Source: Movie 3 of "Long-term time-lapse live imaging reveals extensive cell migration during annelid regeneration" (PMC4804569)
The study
The authors developed a way to keep adults of the small, transparent freshwater worm Pristina leidyi still for days, using the sodium-channel blocker tetrodotoxin and agarose mounting, so that what follows amputation can be filmed continuously in one individual.

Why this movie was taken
It is the high-resolution example for the slide-and-oil mount (worm in agarose under a coverslip, surrounded by halocarbon oil). One paralysed worm had its anterior end cut off (the protocol removes the front 4-7 segments). There is no stain or fluorescent marker; this is transmitted-light DIC, so colours are not reporters. Single panel, one focal plane from a 4D dataset (z-stacks at 3 µm steps every 2 min). Anterior, with the cut end, is to the left. Magnification changes from 100× to 200× at about 30 h (about 35-36 s of movie time), so apparent size jumps there. The red clock reads hours:minutes:seconds, from 0 to about 117 h; whether its zero is exactly the moment of cutting is not stated. No scale bar; adults are about 200 µm wide.

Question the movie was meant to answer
What happens at and behind the cut anterior end over about five days, and when do any changes in shape, size or internal structure occur?

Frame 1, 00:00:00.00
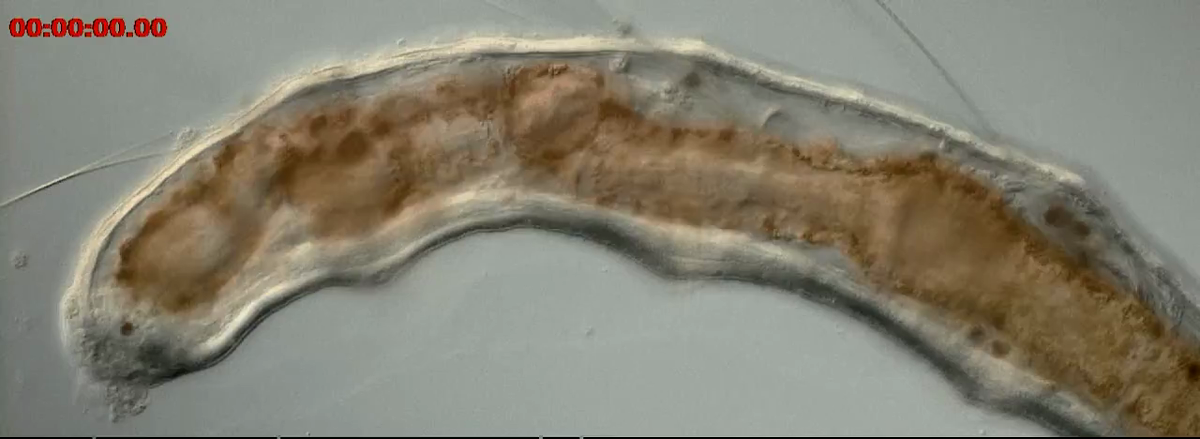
The subject is a small annelid whose body is a tube within a tube. The outer body wall, made of epidermis and muscle under a thin cuticle, surrounds a fluid-filled coelom and a gut running lengthwise, with a ventral nerve cord beneath it. The contrast is optical, so the dark tone of the gut is natural pigment, probably from its contents and the chloragogen cells that coat it. Long, fine bristles project from the convex side; since hair chaetae are dorsal in Pristina, the concave, thicker wall is probably ventral and likely carries the nerve cord.

Amputation has removed the brain, mouth and foremost segments. From other work, Pristina can seal such a wound, build a blastema of proliferating cells and pattern it into a new head within days. The movie asks when each step occurs here, with tetrodotoxin silencing the sodium-channel activity that drives movement.

At clock zero the stump has no visible head structures. The body wall narrows around the cut, suggesting muscle has already constricted it, but the tip is ragged, with loose material, probably damaged cells, clinging outside. The swollen gut ends short of the tip, leaving a small paler zone. No blastema is evident, and one focal plane cannot show whether the epidermis is continuous.

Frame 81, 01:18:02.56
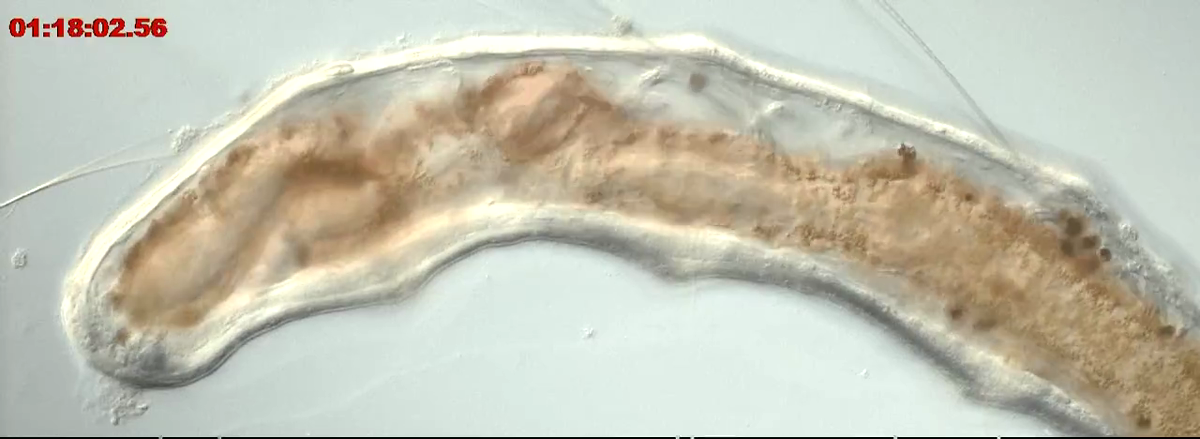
The stump is closing its wound. The ragged tip becomes a smooth, rounded cap, mostly within the first 24 minutes and changing little afterward, while the loose material remains outside as probable discarded cell debris. Such speed fits contraction of the body wall and spreading of existing epidermal cells better than cell division. The outline now looks continuous in this plane, though one optical section cannot prove a complete seal. The pale zone between gut and tip has not clearly enlarged, so no blastema is evident yet.

Behind the tip the front of the body also fills out: the ventral wall moves outward over about the first 40 minutes, widening the profile there by roughly a tenth, while the dorsal wall stays put. Relaxation after the cut, or pressure recovering once the wound is closed, could cause this. The gut keeps changing shape, its front chambers elongating and folding against each other and the bulge farther back changing form. Gut muscle therefore probably remains active, perhaps through calcium-based contractions that tetrodotoxin does not block. Dark, rounded cells rearrange in the dorsal coelom, probably coelomocytes or shed chloragogen cells carried by fluid. The paler gut at the end reflects brighter illumination, not pigment loss.

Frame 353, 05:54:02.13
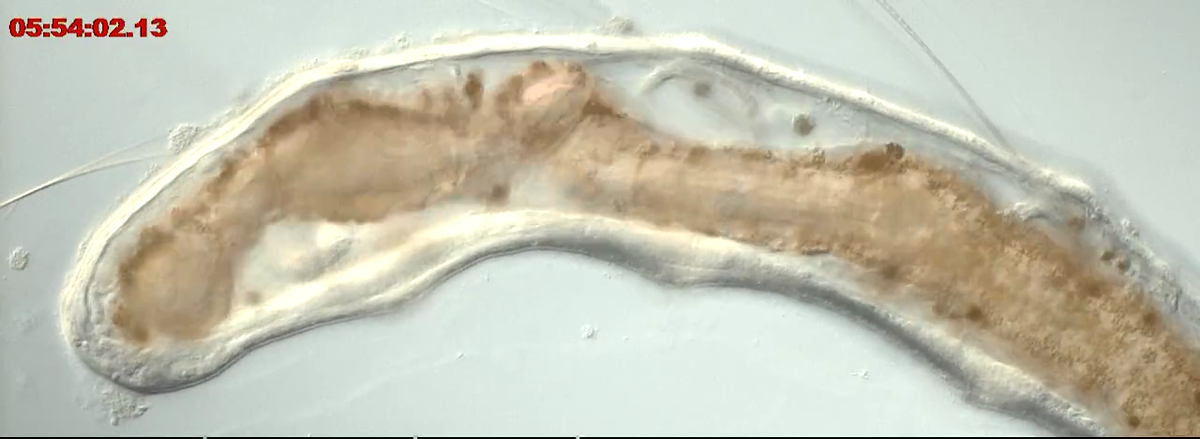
The closed stump holds its shape while the gut behind it keeps moving. The front gut stays folded until 05:30, shifting back and forth without net progress, and from 03:24 to 05:30 one part repeatedly appears as a round profile, as a bend seen end-on would. Then, within 12 minutes, it opens into a straight tube. At 05:48 the rounded bulge farther back is drawn out as well, so for a moment the gut runs as one continuous tube; by 05:54 the bulge has begun to re-form, while the front part still lies against the dorsal wall above a clear ventral coelomic space. The separate "front chambers" I described earlier, and the bulge too, are therefore probably bends of one folded tube.

So sudden an unfolding, with the body wall nearly still, fits a contraction or pressure wave in the gut better than gradual refilling, although movement through the focal plane may exaggerate it. Dark, rounded cells also change position in the dorsal coelom, consistent with drifting in fluid stirred by the gut.

The rounded cap and the narrow pale zone behind it barely change, so there is still no visible blastema. Migration or early cell-cycle entry could be under way, but unstained DIC at this magnification would not reveal it.

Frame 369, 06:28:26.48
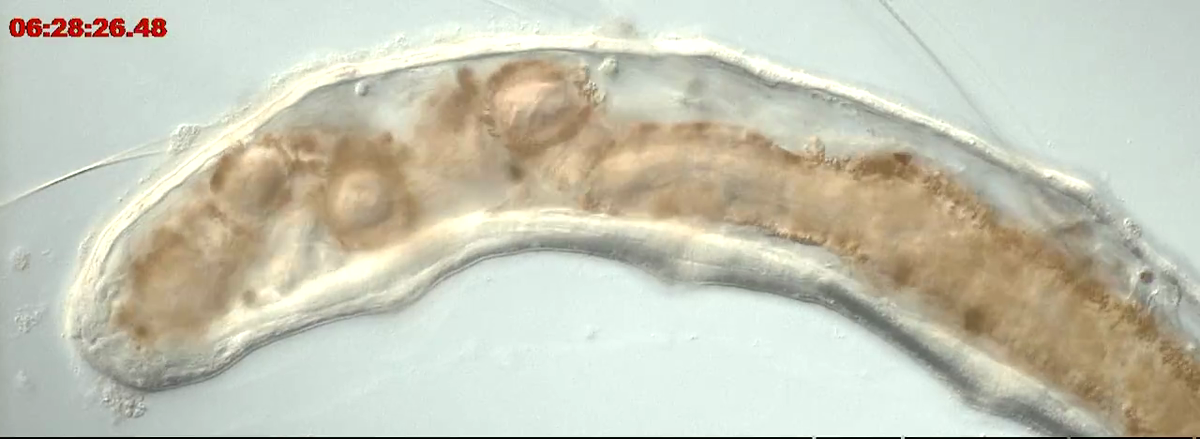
The front gut has folded up again, so the straight, open tube at 05:54 was a passing posture rather than lasting unfolding. By 06:16 it has drawn away from the dorsal wall and bent into tight loops, and over the next 12 minutes these change little except that one turns more fully end-on. The loops now appear as rounded profiles with a dark rim around a paler core, as expected of a tube cut crosswise: probably chloragogen cells coating the gut wall and lumen. This strengthens the single-folded-tube reading, though some loops may simply have entered the focal plane.

Because the body wall barely moves, the gut is probably being bent by its own muscle and by slack left after its front attachment was cut. Coelomic fluid makes room, with space opening dorsally where the tube had lain, and the free dark cells seen there farther back are no longer in view.

The rounded cap and pale zone remain essentially unchanged, with no visible blastema.

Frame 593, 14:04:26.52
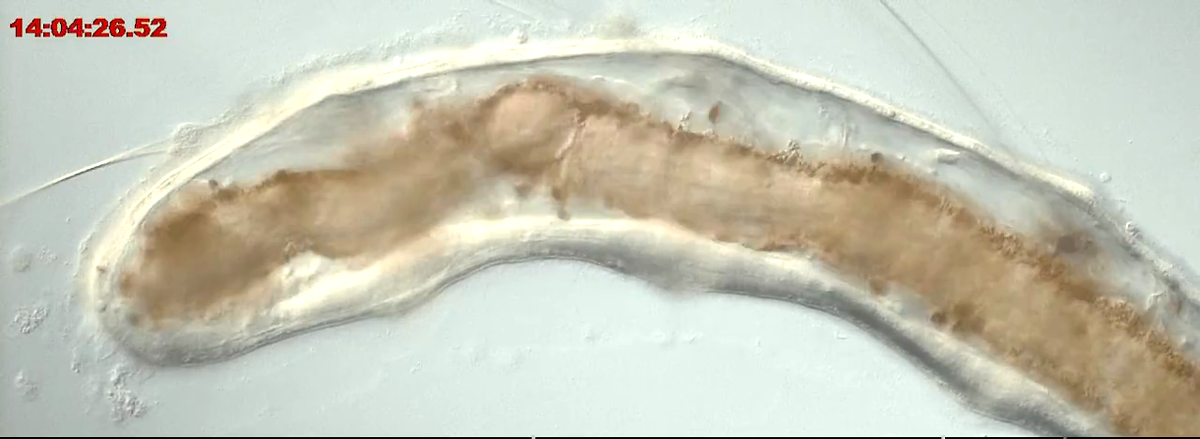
The front gut has straightened again, this time with a posture that lasts. By 07:52 two of the round profiles have resolved into one continuous arch over a ventral coelomic gap, which supports the single-folded-tube reading. The arch tightens by 10:16, then opens before 11:28 into a nearly straight tube that largely holds through 14:04, with a notch between two portions at 12:40. The rounded bulge farther back persists, so the gut is not fully straight. Gut muscle is probably still active, while a septum or local contraction could cause the notch; focal drift may contribute.

The stump tip also draws back slightly and gradually, leaving the discarded debris behind while a nearby bristle stays put. This points to local shortening, probably from body-wall muscle tone or tissue compaction, rather than movement of the whole worm.

Dark coelomic cells come and go in the dorsal space. The pale zone has not enlarged and may be narrower, so no blastema is visible at 14 h, though early proliferation cannot be excluded.

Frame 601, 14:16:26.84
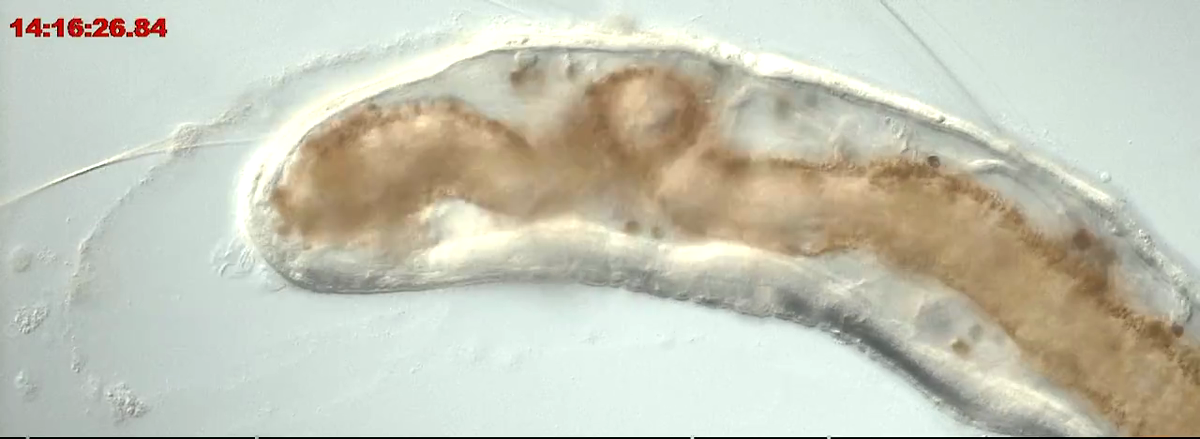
The stump has abruptly shortened, with the front end pulling back by more than half a body width within 12 minutes, far faster than its earlier slow retreat. The worm's former outline remains as a shell of debris, probably mucus and shed material held at the agarose surface. The tissue farther back and its dorsal bristle hold their place, so this is contraction of the front region rather than drift of the whole animal.

Longitudinal body-wall muscle is the likely driver, either because paralysis is incomplete or because the muscle can contract without sodium-channel activity. The ventral bend also flattens, and the front gut buckles again into an arch and a round loop. Body shortening can therefore fold the gut as well. It does not replace gut muscle as the explanation for the earlier folding, because those bends came and went while the tip moved by only a small fraction of a body width.

The cap stays rounded and intact, so the closure withstands this strain. Granular pale tissue is clearer at the ventral tip, but compaction or an altered plane explains it as well as an early blastema.

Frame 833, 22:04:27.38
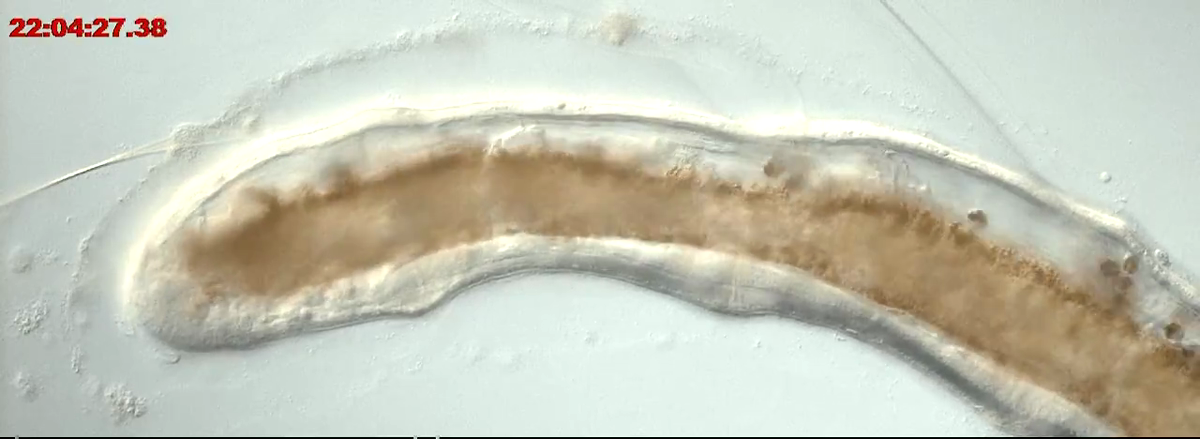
The stump repeatedly lengthens and shortens, then settles. It partly re-extends by 15:28, nearly fills its old debris outline by 15:52, holds until 17:52, and is strongly retracted again by 18:04, a shortening of about one body width within 12 minutes. By 19:28 it has extended once more, and it stays long through 22:04. Such reversibility means active body-wall muscle: longitudinal fibres probably shorten it, while circular fibres and coelomic pressure help re-extend it. Paralysis is therefore incomplete at the front, and the earlier slow retreat needs no tissue compaction.

The gut changes posture too. By 15:28 its loops and the rounded bulge farther back have been drawn out into one straight tube, which supports reading the bulge as a bend. It then follows the body to a large extent, bending sharply at 18:04 and lying straight when the worm is extended. The rounded cap survives both cycles, so the closed wound is mechanically sound.

From 19:28 to 22:04, while body length barely changes, the pale granular tissue at the ventral tip becomes broader and the dark gut ends farther behind it. This is the first candidate for a young blastema, at an age when blastemas become visible in this species (12-24 h, PMC3464666), but gut retraction or a shifted focal plane could look similar.

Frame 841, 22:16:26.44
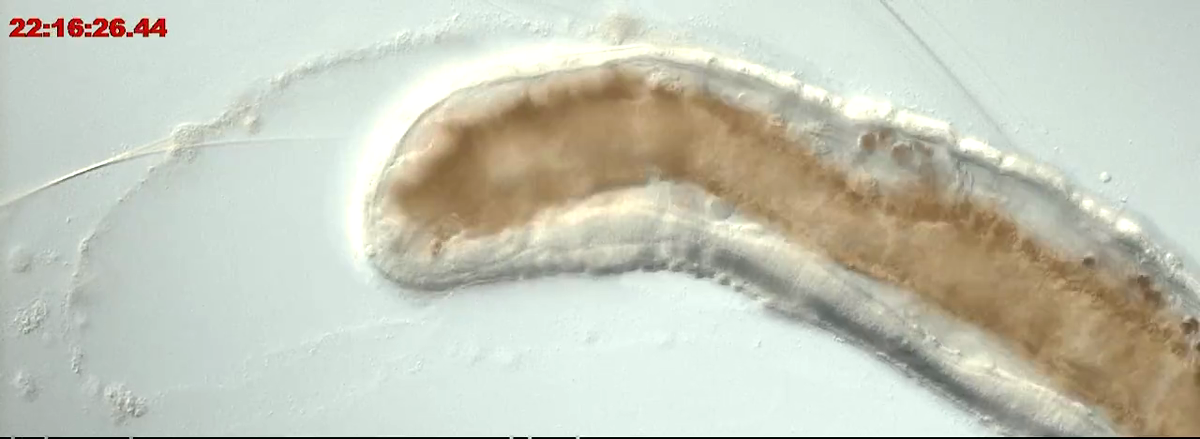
The stump has contracted again, its tip pulling back by about a body width within 12 minutes, so the long, extended state from 19:28 was only a pause. Longitudinal body-wall muscle is the likely driver. The dorsal surface is now thrown into small, regular folds well behind the tip, as cuticle and epidermis would pucker over shortening muscle, and the ventral wall thickens.

The gut accommodates this differently from before: it shortens, widens and bends once rather than looping, and presses toward the dorsal wall, narrowing the front coelom. Dark cells farther back now form a dorsal cluster, probably carried there by displaced coelomic fluid.

A long bristle stays in place as the stump withdraws, so I relied too much on stationary bristles as evidence that nearby tissue was fixed; the folds support contraction better.

The cap remains intact. The pale tissue at the tip is narrow again in front of the gut, which weakens the blastema reading: its breadth depends at least partly on posture and focal plane.

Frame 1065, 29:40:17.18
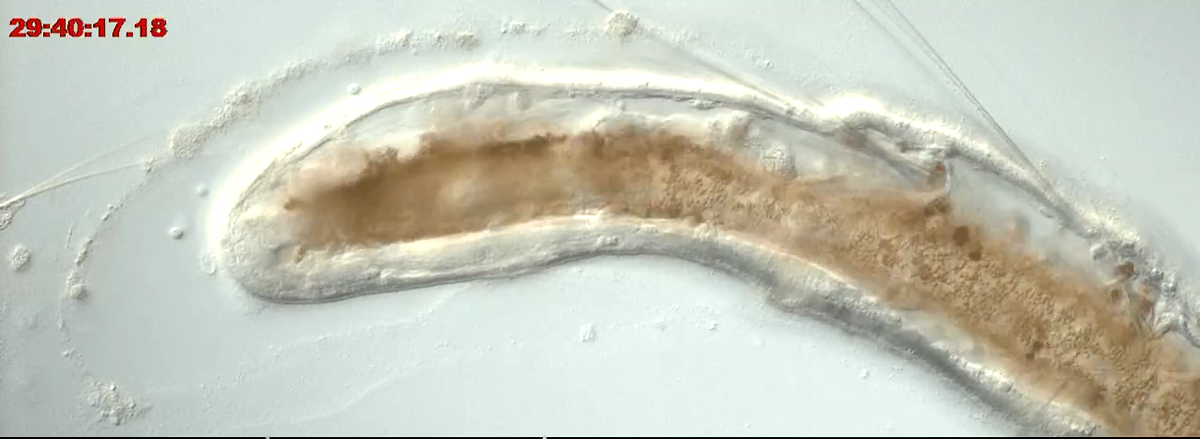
The stump re-extends, then settles into a long, stable posture. Most of the recovery comes within about 36 minutes, by 22:52, and the rest is a slow creep to about 24 h; the tip then stays nearly fixed for more than five hours, still short of its old debris outline. The dorsal puckers smooth out as it lengthens. Relaxation of longitudinal muscle, with circular muscle and coelomic pressure, probably drives the recovery, and the gut straightens along with it.

Pale tissue fills the tip ahead of the gut from 24:16 onward. A small pigmented clump at the gut's front, perhaps chloragogen cells, persists throughout; the tissue ahead of it thickens only slightly, if at all. Its persistence in a steady posture modestly restores the blastema reading, but neither proliferation nor head structure is evident.

The granular gut surface and dorsal bristles appear together between 23:52 and 24:16 while the body barely moves, so a shifted focal plane is likelier than new differentiation. Dark cells still change position in the dorsal coelom, so some internal movement continues while the body wall is quiet.

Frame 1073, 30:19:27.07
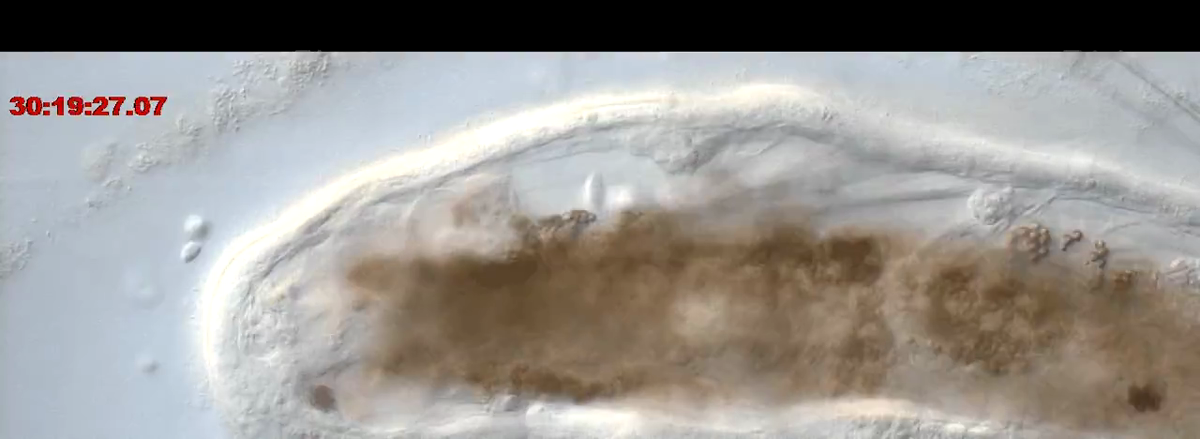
The stump holds its long, extended posture, with body-wall muscle still quiet. The doubled magnification accounts for its apparent growth: allowing for it, the pale tissue ahead of the gut is about as deep as before, so this interval adds no evidence of outgrowth.

The closer view shows better what that tissue contains. Beneath the smooth epidermal cap lie granular, rounded profiles, probably cells packed between the wound surface and the gut. They could be blastema cells, migrated coelomic cells or healing tissue; unstained DIC cannot distinguish these, and no head structure is visible. The dark clump near the ventral tip now looks rounded and separate from the gut, so if it is the one I placed at the gut's front, it may be a free cell or cluster.

Fine strands cross the dorsal coelom, probably septa or muscle fibres. Dark coelomic cells shift between 29:40 and 29:52 while the body wall stays still, and clusters of dark spherules beside the gut fit chloragogen cells or their granules.

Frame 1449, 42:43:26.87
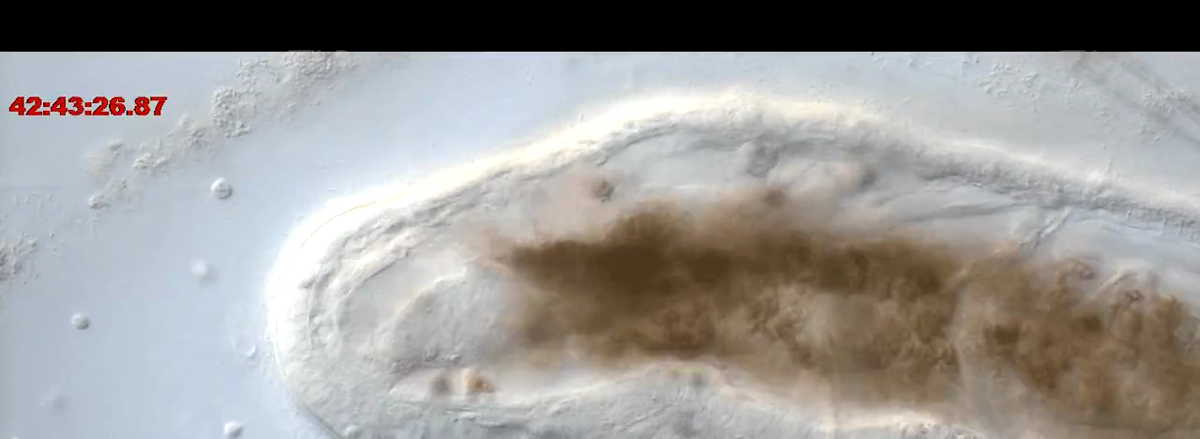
The stump is reorganising internally while its resting outline changes little. Ahead of the pigmented gut, a pale, smooth-edged dome emerges by 34:31 and sharpens through 42:43, apparently joined to the gut's front. It is probably the closing or remodelling gut end, where new foregut may form, but DIC cannot show whether its cells are new, dedifferentiated or simply free of chloragogen cells.

The pigmented front now lies roughly half again as far behind the tip, a mostly gradual change. The wall around the tip, especially ventrally, looks thicker and more layered from about 38:31, as expected if epidermis thickens and blastema cells collect beneath it. A clear gap, probably coelom, separates this wall from the dome, so the pale tissue I treated as one possible blastema includes at least two structures.

The front still contracts: it retracts abruptly and briefly at 32:07, and again at 41:07, when a deep dorsal crease folds in behind the tip and the lobe rounds up. Each time it mostly recovers within the next hour or so, so these are muscle events, not loss of tissue, and compaction and focal shifts may contribute to the later thickening. Pigmented clumps remain free in the coelom; no head structure is evident.

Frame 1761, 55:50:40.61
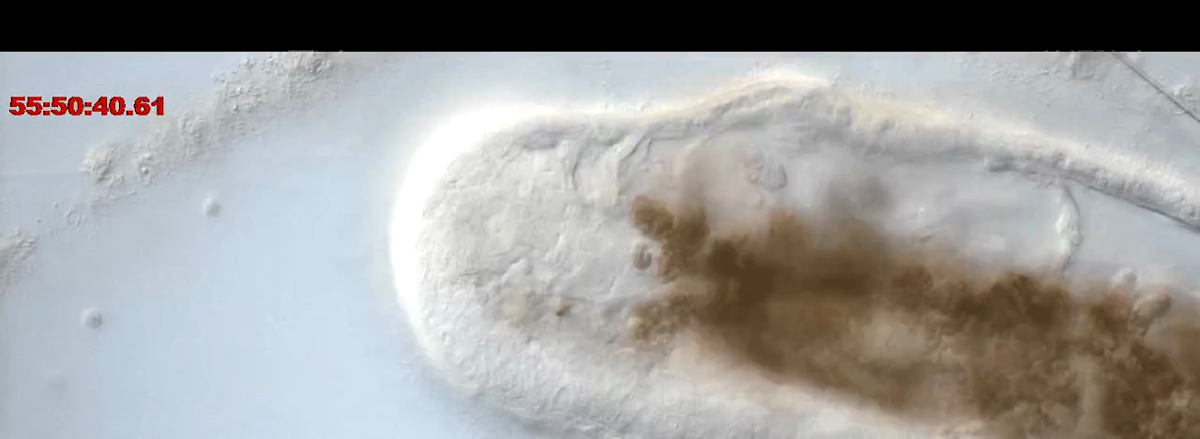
The regenerating front is becoming a distinct, blunt lobe. A dorsal fold first deepens there only when the front contracts, at 45:43 and again at 51:26, but from 51:38 a shallow dip remains as the tip moves, so it now marks a lasting boundary between the lobe and the older body. Blastema growth could produce such a boundary, with muscle tone accentuating it and the repeated creasing showing where the new wall bends most easily.

The pale gut end changes little through 47:43, but after the clock's gap of about three hours, ending near 51 h, it is longer and blunter, nearly filling the former coelomic gap, and the ventral wall around it is thicker. This fits foregut remodelling beside accumulating blastema; its pace across the gap is unknown, and refocusing may contribute.

Body-wall muscle pulls the front back sharply at 45:55 and again at 55:50. In relaxed posture at 52-55 h the pigmented gut front lies nearly a fifth farther behind the tip than at 42:43, so the lobe has lengthened modestly; the contraction at 55:50 squeezes most of that gain out of view. The lobe then looks solid and granular, but compression and a more superficial plane could explain that. Strands at its dorsal base are probably muscle or septa. No mouth, brain or new bristles are recognisable.

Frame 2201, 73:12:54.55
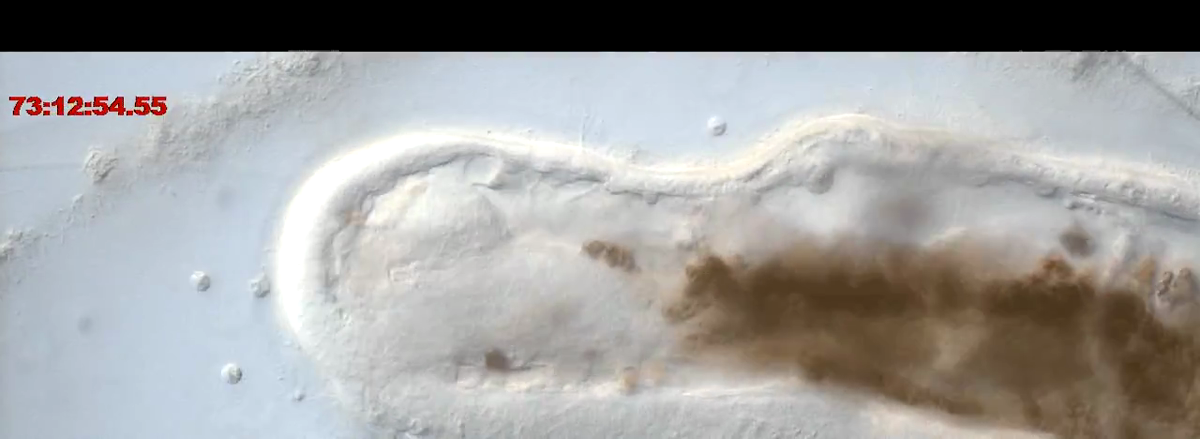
The regenerating front is now lengthening. The advance of the tip by 58:26 is recovery from the 55:50 contraction, but from 63:22 to 73:12 the tip barely moves while the pigmented gut and dorsal hump shift backward, making the pale lobe about 30% longer. Blastema growth and foregut elongation could push the older tissue back, although shortening of the older body may contribute. Remodelling of old gut is also plausible: *P. leidyi* regrows at most four head segments and refashions older ones when more are lost (PMC5051023). Pigmented clumps, probably chloragogen cells, stay near the lobe's middle and rear as the gut front recedes, so much of the change lies toward the lobe's base.

Inside, a rounded pale mass sharpens beneath the dorsal wall from 63:22 and is large and smooth-edged by 70:34. Its position suits a brain rudiment or regenerating pharynx, but DIC cannot decide.

The lobe retracts abruptly at 72:24 and is extended again by 73:12, so its muscles still act. The dorsal dip looks broader and shallower then, but posture after that contraction may explain it as well as blending of new and old tissue. The layered wall reappears at 58:26, so the solid lobe at 55:50 was mainly compression or a superficial plane. No mouth or new bristles are recognisable.

